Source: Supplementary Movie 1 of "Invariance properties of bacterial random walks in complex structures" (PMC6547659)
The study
The authors build microscopic chambers containing randomly placed obstacles, let swimming E. coli enter and leave them, and track the cells to measure path lengths and residence times inside.

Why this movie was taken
It shows the raw behaviour and the tracking in chambers with an increasing density of obstacles. The bacteria are a smooth-swimming E. coli strain (HCB437) expressing the red fluorescent protein mRFP1, at low density, filmed by epifluorescence. Each chamber is a roof held up by pillars on a coverslip; the 1.4 µm gap keeps the cells in one focal plane. The pillars are the obstacles: short segments 3.7 µm long and 0.7 µm thick. The circular structures in this experiment have a radius of 31 µm. There is one view, and the obstacle number differs between the first and last frames. Bacteria appear whitish; coloured lines are their tracks (the colours probably only tell tracks apart; the paper does not say). Playback is 2x real speed; no clock or scale bar is visible in the frames supplied.

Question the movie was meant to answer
How do bacteria move through the chambers, and does this differ with the number of obstacles?

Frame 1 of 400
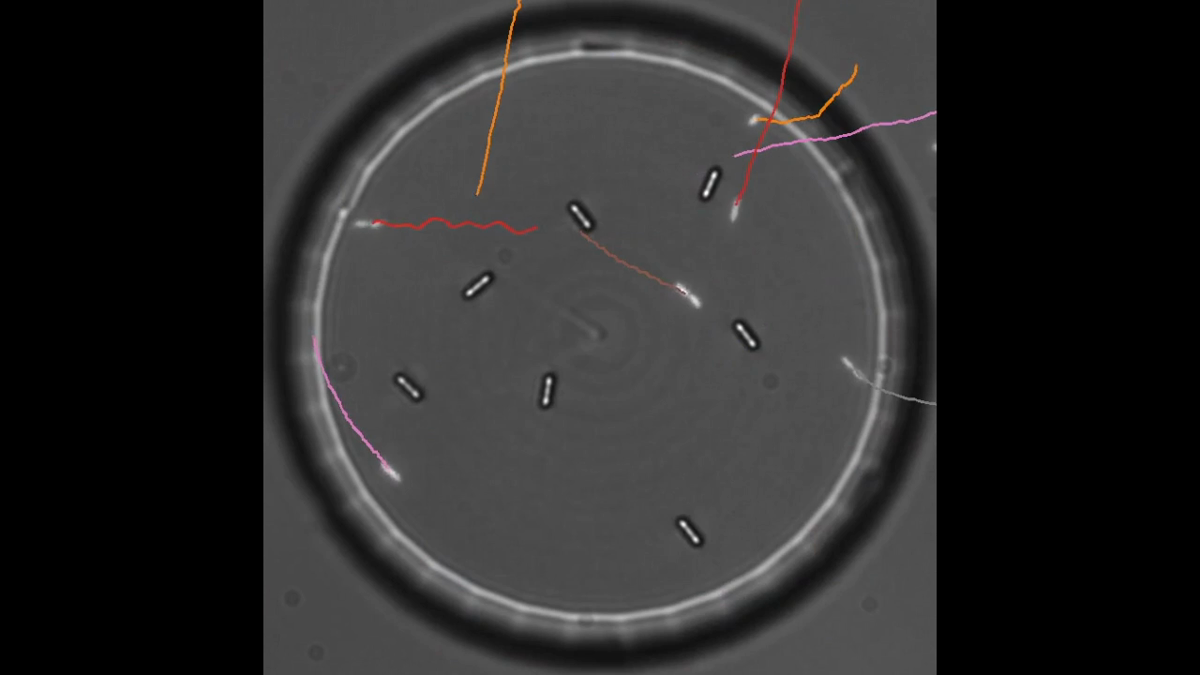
Each E. coli cell here is driven by rotary motors that turn several helical flagella as a bundle behind the body. HCB437 lacks a working chemotaxis pathway, so its motors keep turning counterclockwise and the bundle stays together. With tumbles essentially absent, its heading should change mainly through rotational diffusion and contact with surfaces. The 1.4 µm gap leaves little room above or below a cell body, so swimming is almost planar, and the rim is open for cells to enter and leave. The experiment asks how pillars that deflect or detain cells change the path length and time spent inside.

The chamber is now sparse, with seven scattered pillars and about six mRFP1-expressing cells, too few to crowd one another. Most tracks are long, smooth runs, as expected without tumbling, and several cross the rim, showing that it is passable. One cell's track undulates regularly, probably because its body wobbles as it counter-rotates against the bundle. Another bends near the rim, perhaps from touching the roof edge. One track starts beside a central pillar, with the cell at the other end already near the next pillar, but a single frame cannot show whether the first pillar deflected it. Residence times cannot be judged yet either.

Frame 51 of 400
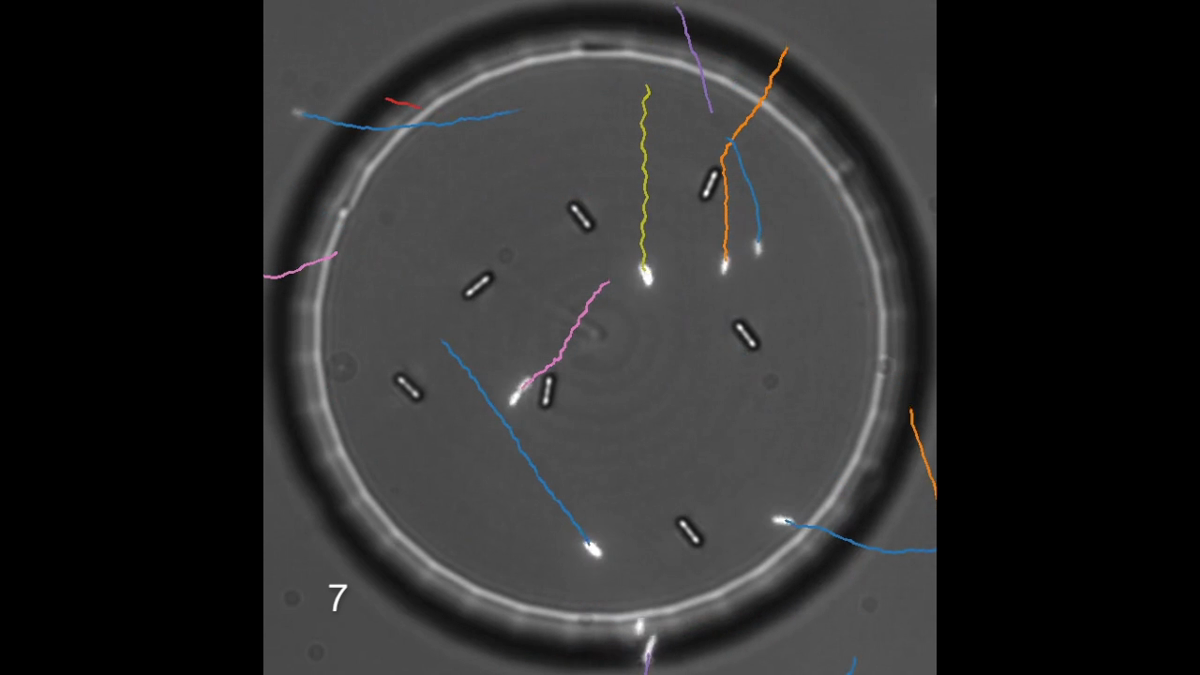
Every cell inside at the start has now swum out and newcomers have replaced them, so residence in this seven-pillar chamber is short and most crossings are close to single chords. One cell ran almost straight from the right rim to the upper-left exit, as expected when the flagellar bundle stays intact and cells do not tumble.

Pillars redirect cells without holding them for long. The cell near the centre reached the pillar on its right, slid along it, then continued out; another clipped the end of the upper-central pillar and turned slightly before leaving on the left. A recent entrant changed heading where it met the upper-right pillar and now swims past it. Steric contact, probably aided by hydrodynamics, aligns the body while the bundle keeps pushing.

Just before the right-hand pillar, the central cell met another swimming down from the top. Both tracks took new labels there, but the second cell kept its heading, so this meeting scattered it little if at all. Two cells followed the rim before leaving along it, so the edge may also guide swimmers.

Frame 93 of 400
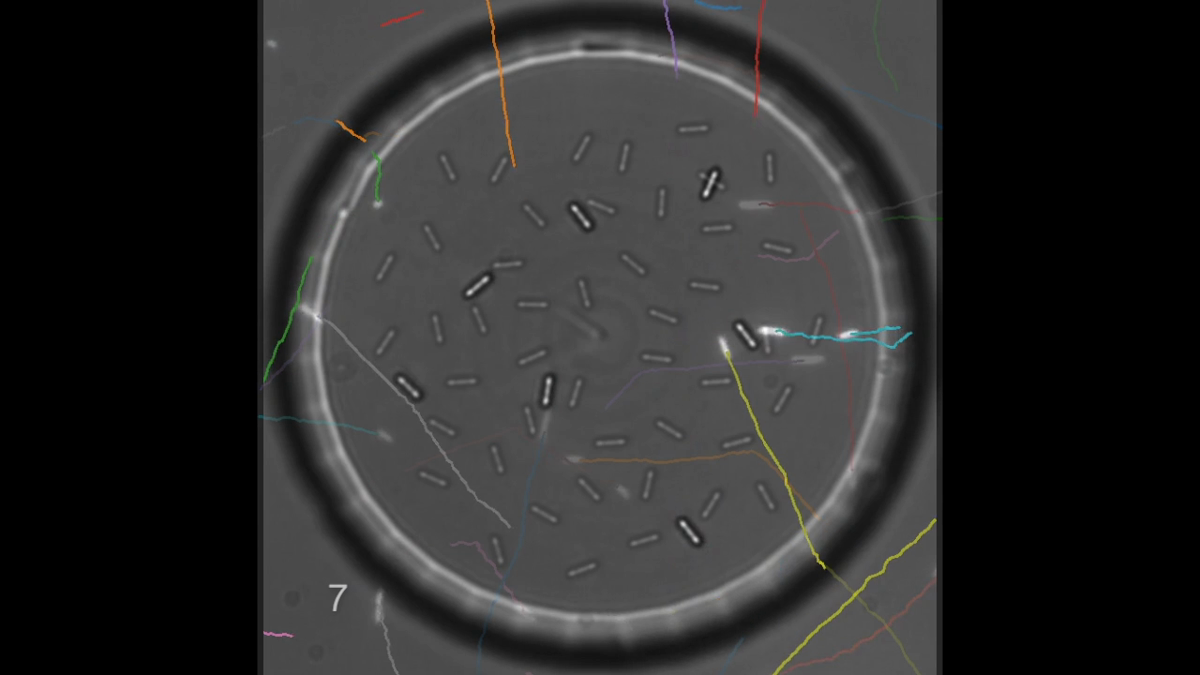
The seven-pillar chamber keeps exchanging its cells: all those inside at the last note have left, and most later entrants have crossed and gone. One cell entered at the bottom rim, brushed past the lowest pillar and left near the top on an almost full-diameter path.

The clearest deflection is at the central pillar. A cell arriving obliquely turned sharply, slid along the pillar's long face and swam on to the upper rim without visible detention, probably because contact aligned its body with the wall while the bundle kept pushing. This cell and another had met just before; their labels apparently switched there. The upward swimmer kept close to its heading, while this one swung by roughly 20° with no pillar touching it, so encounters between cells may also scatter them slightly.

Two other cells followed the outer rim in opposite directions, supporting edge guidance.

The current frame blends into a much denser chamber, so the faint pillars did not appear around these cells. Some faint tracks already kink beside pillars, but residence there cannot yet be judged.

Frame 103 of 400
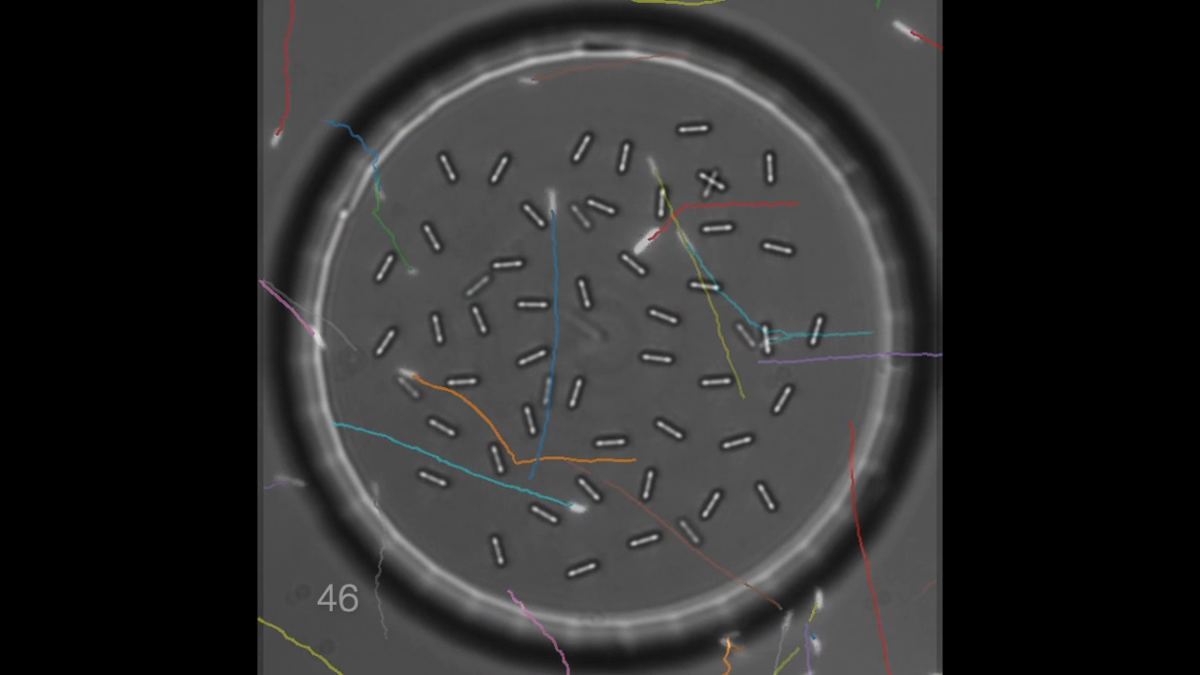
In the 46-pillar chamber, now almost fully faded in, the E. coli still swim fast, but gaps between pillars are short and some runs end in a sharp turn. One cell coming in from the right met a near-vertical pillar end and veered obliquely downward, still moving. Another, swimming left in the lower half, turned steeply upward at a pillar, moved off along it, then curved back toward its old heading. As tumbling is essentially absent, contact probably rotated these bodies while the bundle kept pushing.

Higher density does not trap every cell: one swam up past the centre almost straight, another crossed from the left rim, and two left on the right side without visible detention. One cell follows the upper rim.

In the fading seven-pillar chamber, one cell turned along a pillar's long face. Its neighbours' apparent meeting with the deflected newcomer is only the overlay of two recordings. Residence times cannot yet be compared.

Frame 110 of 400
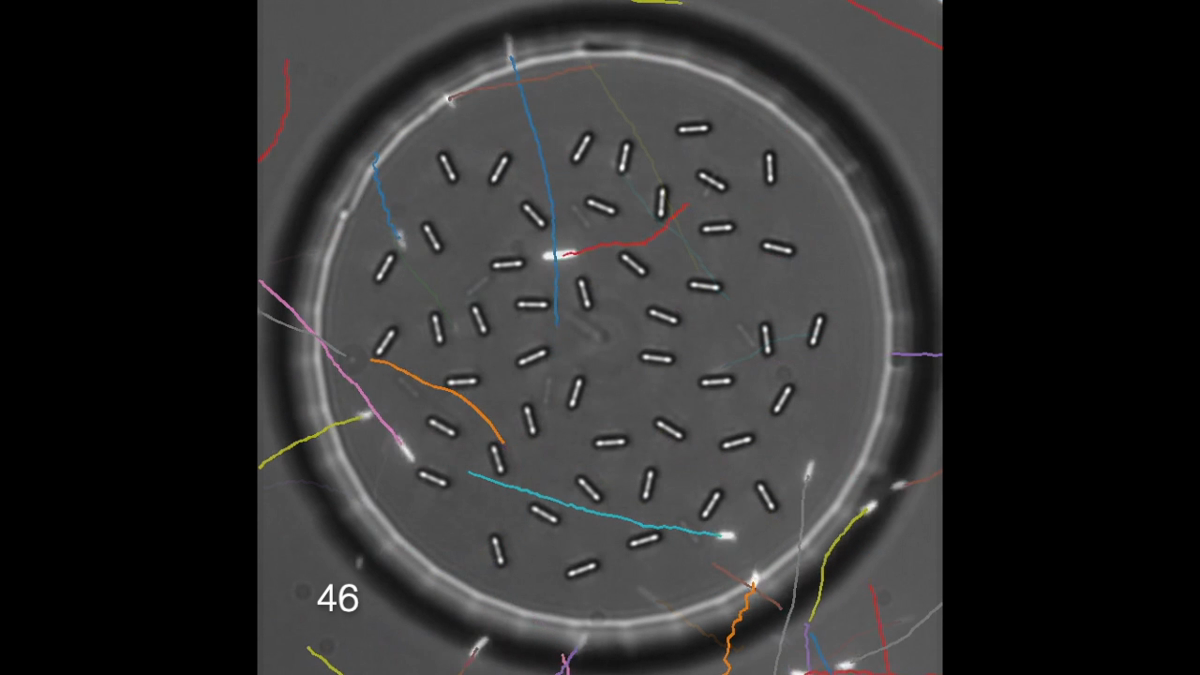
The E. coli among 46 pillars are being redirected repeatedly, yet none visibly stalls against an obstacle. The large, bright cell that had veered at one pillar reached the next within a few body lengths, turned around its end, and now swims close to its original heading. Successive contacts can therefore partly cancel, lengthening the path without reversing the run. The cell in the lower half passed along a pillar's long face and came away at a shallower angle, consistent with steric alignment while its flagellar bundle kept pushing.

Open gaps still permit direct exits: the cell moving up past the centre bent only gently and has crossed the upper rim. New cells enter from the left and lower right on nearly straight paths. A dim cell near the upper-left rim advances more slowly on a wiggly track, perhaps reflecting body wobble or weaker propulsion.

The cell that had turned steeply in the lower half swam past the end of a left-hand pillar, passed close to an incoming cell and left across the left rim within a few frames. Its label was lost at the pillar, so the track's end there is a tracking break, not trapping.

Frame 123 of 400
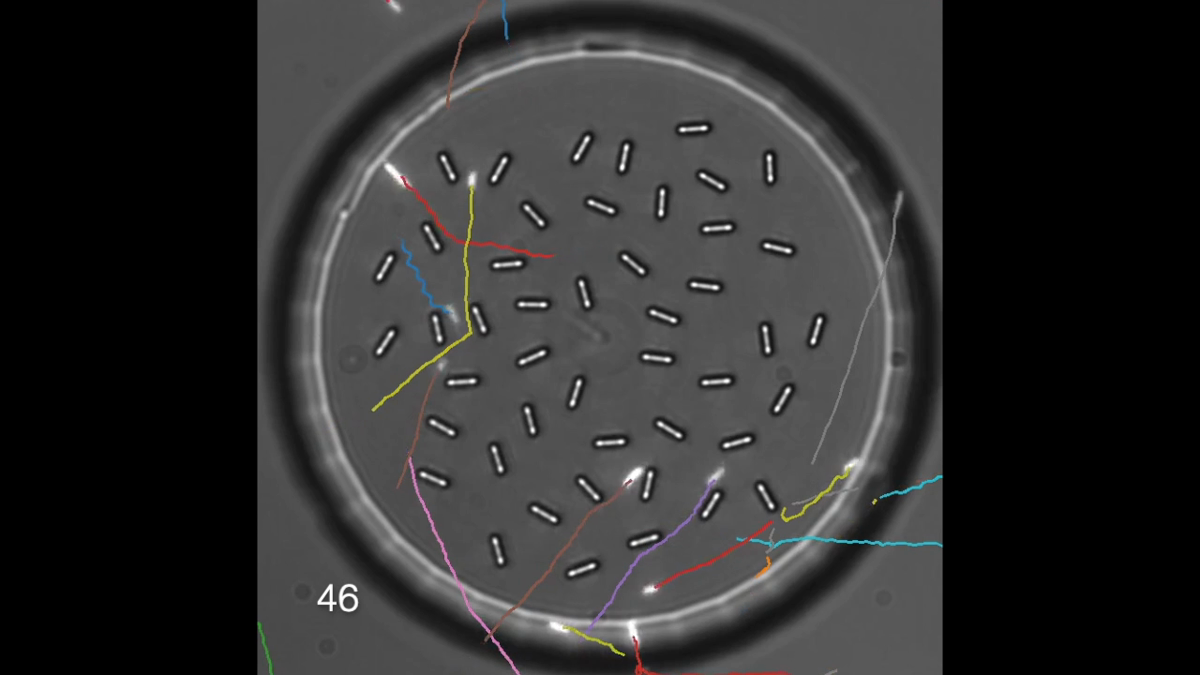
Successive pillar contacts are now turning some E. coli runs into bent paths, though deflection does not always prolong a stay. A cell from the left rim hit a pillar obliquely, turned sharply along its face and swam on upward without visible detention, probably because contact realigned its body while the bundle kept pushing. The bright cell, nearly back on its old heading, met another pillar, turned along it and has reached the upper-left rim. Another, deflected at a pillar near the left edge, was sent straight out at the bottom, so a turn can also shorten residence.

Gaps still matter: one cell crossed the pillar-poor margin almost straight and left on the right. The dim, wiggling cell is still much slower; it has only just rounded its first pillar, so weak propulsion could also lengthen residence.

Near the lower-right pillar, two cells met and their tracks broke; the apparent reversal there may be a label swap. The upper-rim follower turned outward and left.

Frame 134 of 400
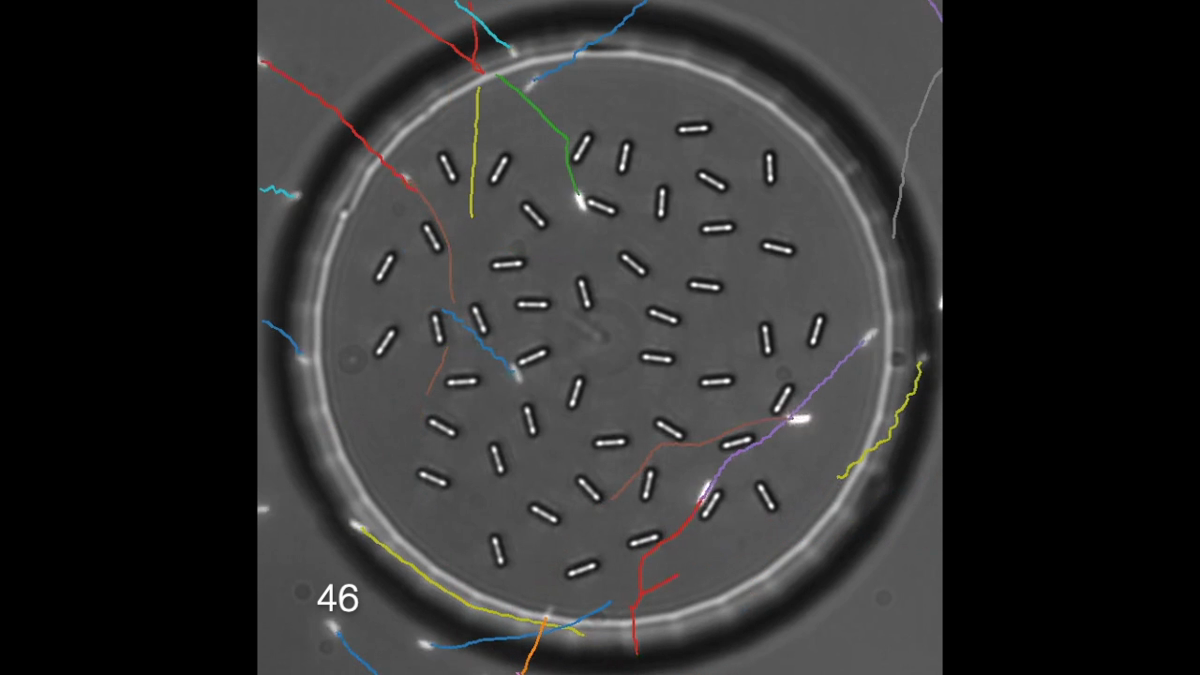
Successive pillars are steering the E. coli without stopping them, and because these smooth swimmers rarely reorient on their own, pillar layout can set their route. The bright cell in the lower half turned at one pillar, slid along the upper face of the next, then brushed under a third, bending one way and back while still moving forward. A newcomer from the bottom rim turned at the lower pillar and passed the next one almost exactly where an earlier cell had gone; that earlier cell has now reached the right rim.

At the top, another entrant turned sharply inward at its first pillar and has already reached a second, so contacts can also carry cells deeper.

The dim cell covered roughly half the bright cell's distance, still consistent with weak propulsion. A different cell followed the lower-left rim, supporting edge guidance.

The forked tracks at the top and bottom rims are probably label swaps: in each, an entering and a leaving cell met and both continued.

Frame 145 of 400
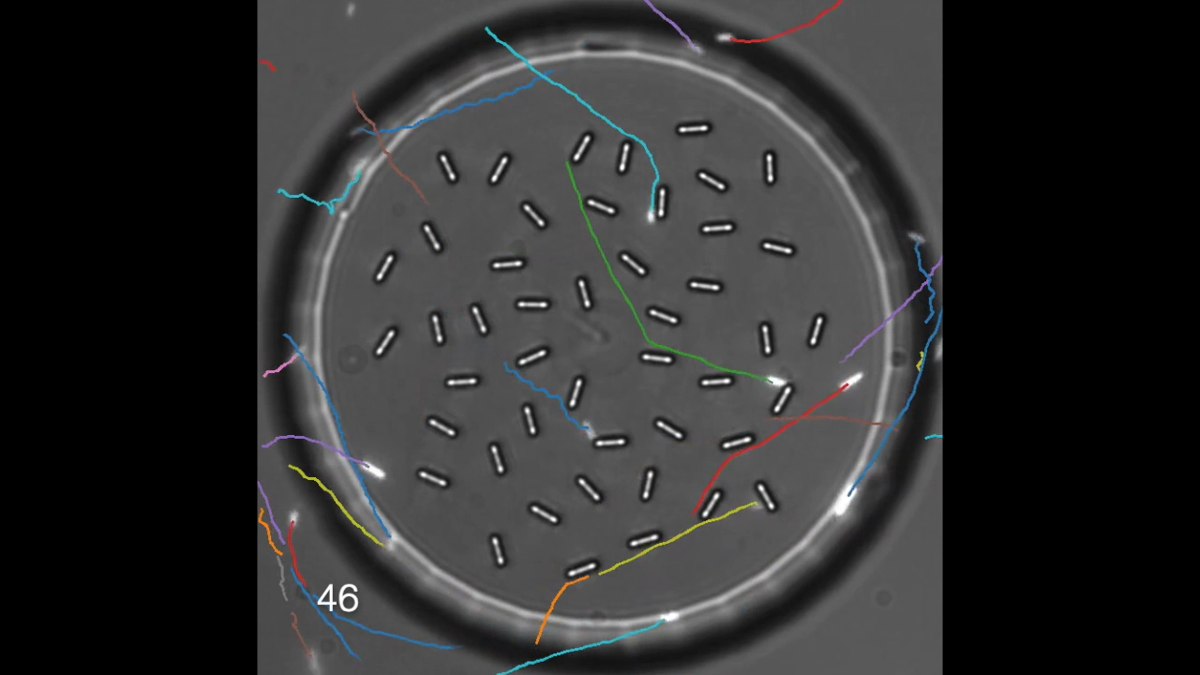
The E. coli are still being steered rather than stopped by the 46 pillars. The bright cell that turned inward near the top ran almost straight through the middle, turned sharply along a pillar's long face and went on without visible delay, now arriving at another. Contact probably rotated its body while the bundle kept pushing. A second entrant from the top curved around a pillar end and slid along its neighbour.

Near the lower-right pillar, the newcomer followed the earlier cell's route but left at a shallower angle, so shared contacts channel cells without fixing their exit. A dim entrant from the bottom was likewise turned along the first pillar; its label change there is probably a tracking break.

The slow, wiggling cell covered about a third of the fastest swimmer's path, keeping weak propulsion a plausible cause of long residence. Along the right rim, two cells met head-on and both continued, supporting edge guidance.

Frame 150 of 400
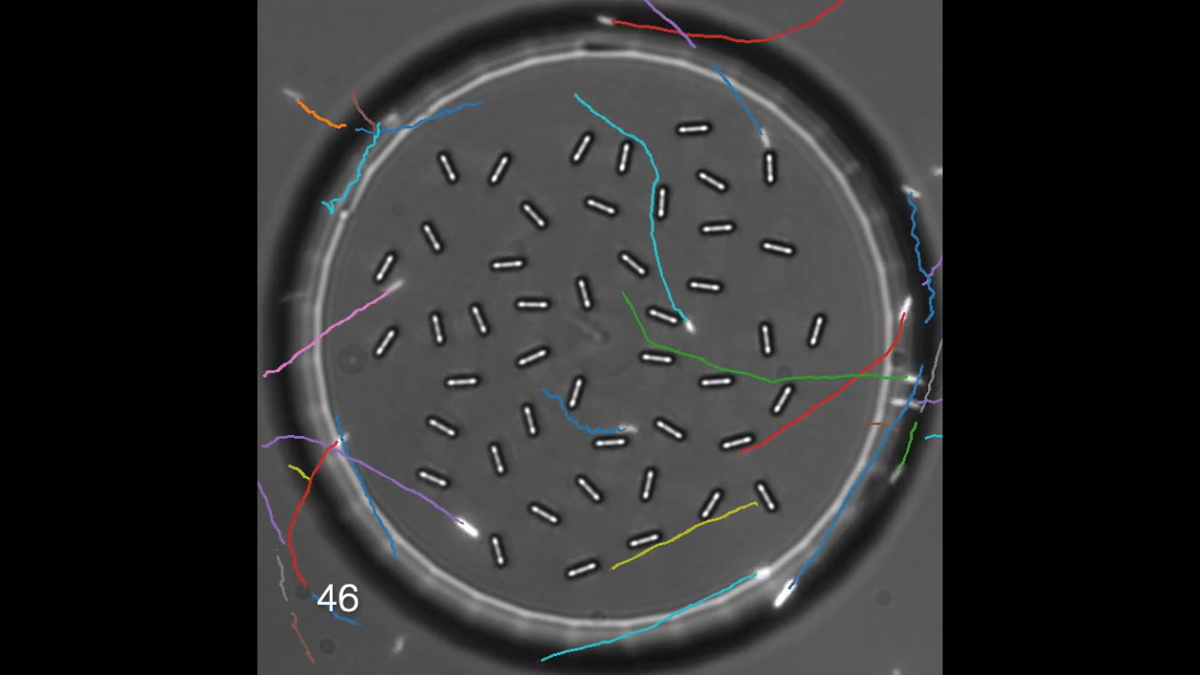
The pillars still turn the E. coli without capturing them, and even weak propulsion does not lead to arrest. The slow, wiggling cell met a pillar's upper face, aligned with it and slid to its far end, covering roughly a third of the fastest swimmer's distance. A flagellar bundle that keeps pushing can therefore move a cell off an obstacle, but more slowly.

The bright cell that crossed the middle glanced off the end of its next pillar, turned slightly and left across the right rim. The second top entrant threaded a gap, then brushed a pillar end and continued. One newcomer from the lower left has so far passed the outer pillars almost straight.

The dim cell at the lower-right pillar slipped past it toward the rim although its track stops there, so that stationary endpoint is lost tracking, not trapping.

The roof edge probably redirects cells too: one reaching the right rim curved upward along it while leaving.

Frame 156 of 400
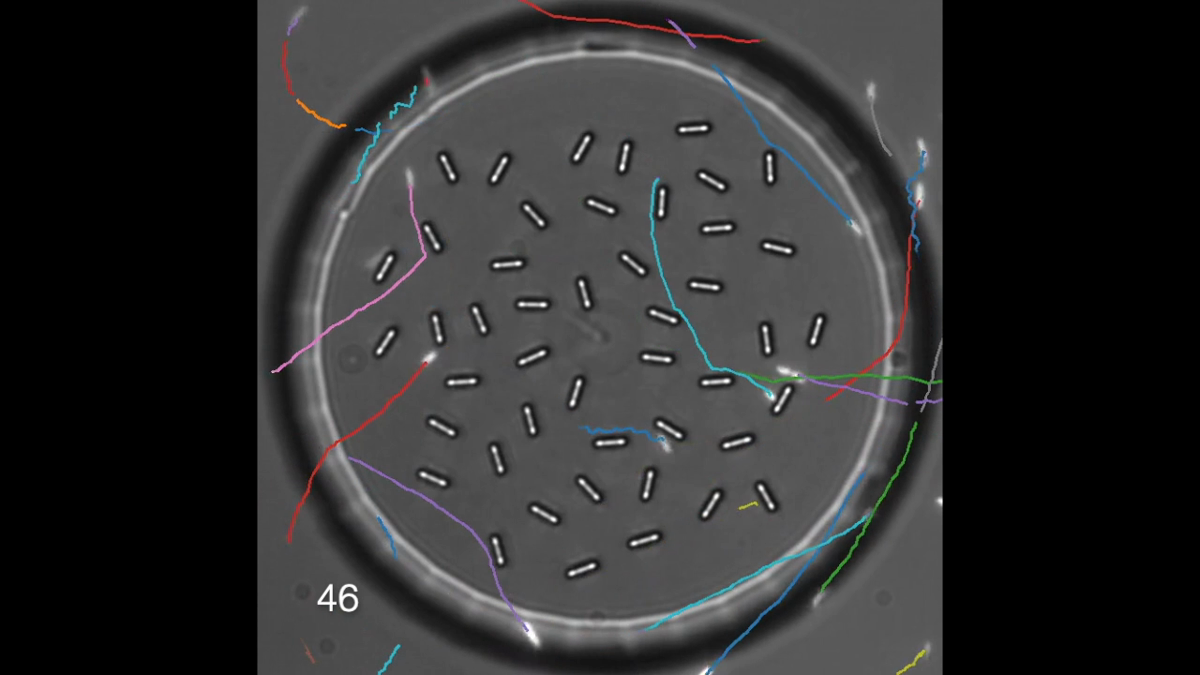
Pillar contacts mostly act by aligning the E. coli with a face, and the angle of approach decides whether that shortens or extends the visit. The bright lower-left cell, nearly straight until now, met its pillar obliquely, rotated downward along the long face and left across the bottom rim within this interval. Another entrant from the left turned sharply at a pillar's lower end and now heads back outward toward the upper-left rim. By contrast, the second top entrant turned along a pillar's upper face, slid past it and went straight to the next, so its path inside keeps lengthening. None stalled, probably because their bundles kept pushing.

A newcomer from the right passes close to that cell with its heading little changed so far.

The slow, wiggling cell is now at its next pillar and seems to be turning under it, again covering about a third of the fast cells' distance. Along the right rim, the deflected cell continues upward following the edge, further supporting edge guidance.

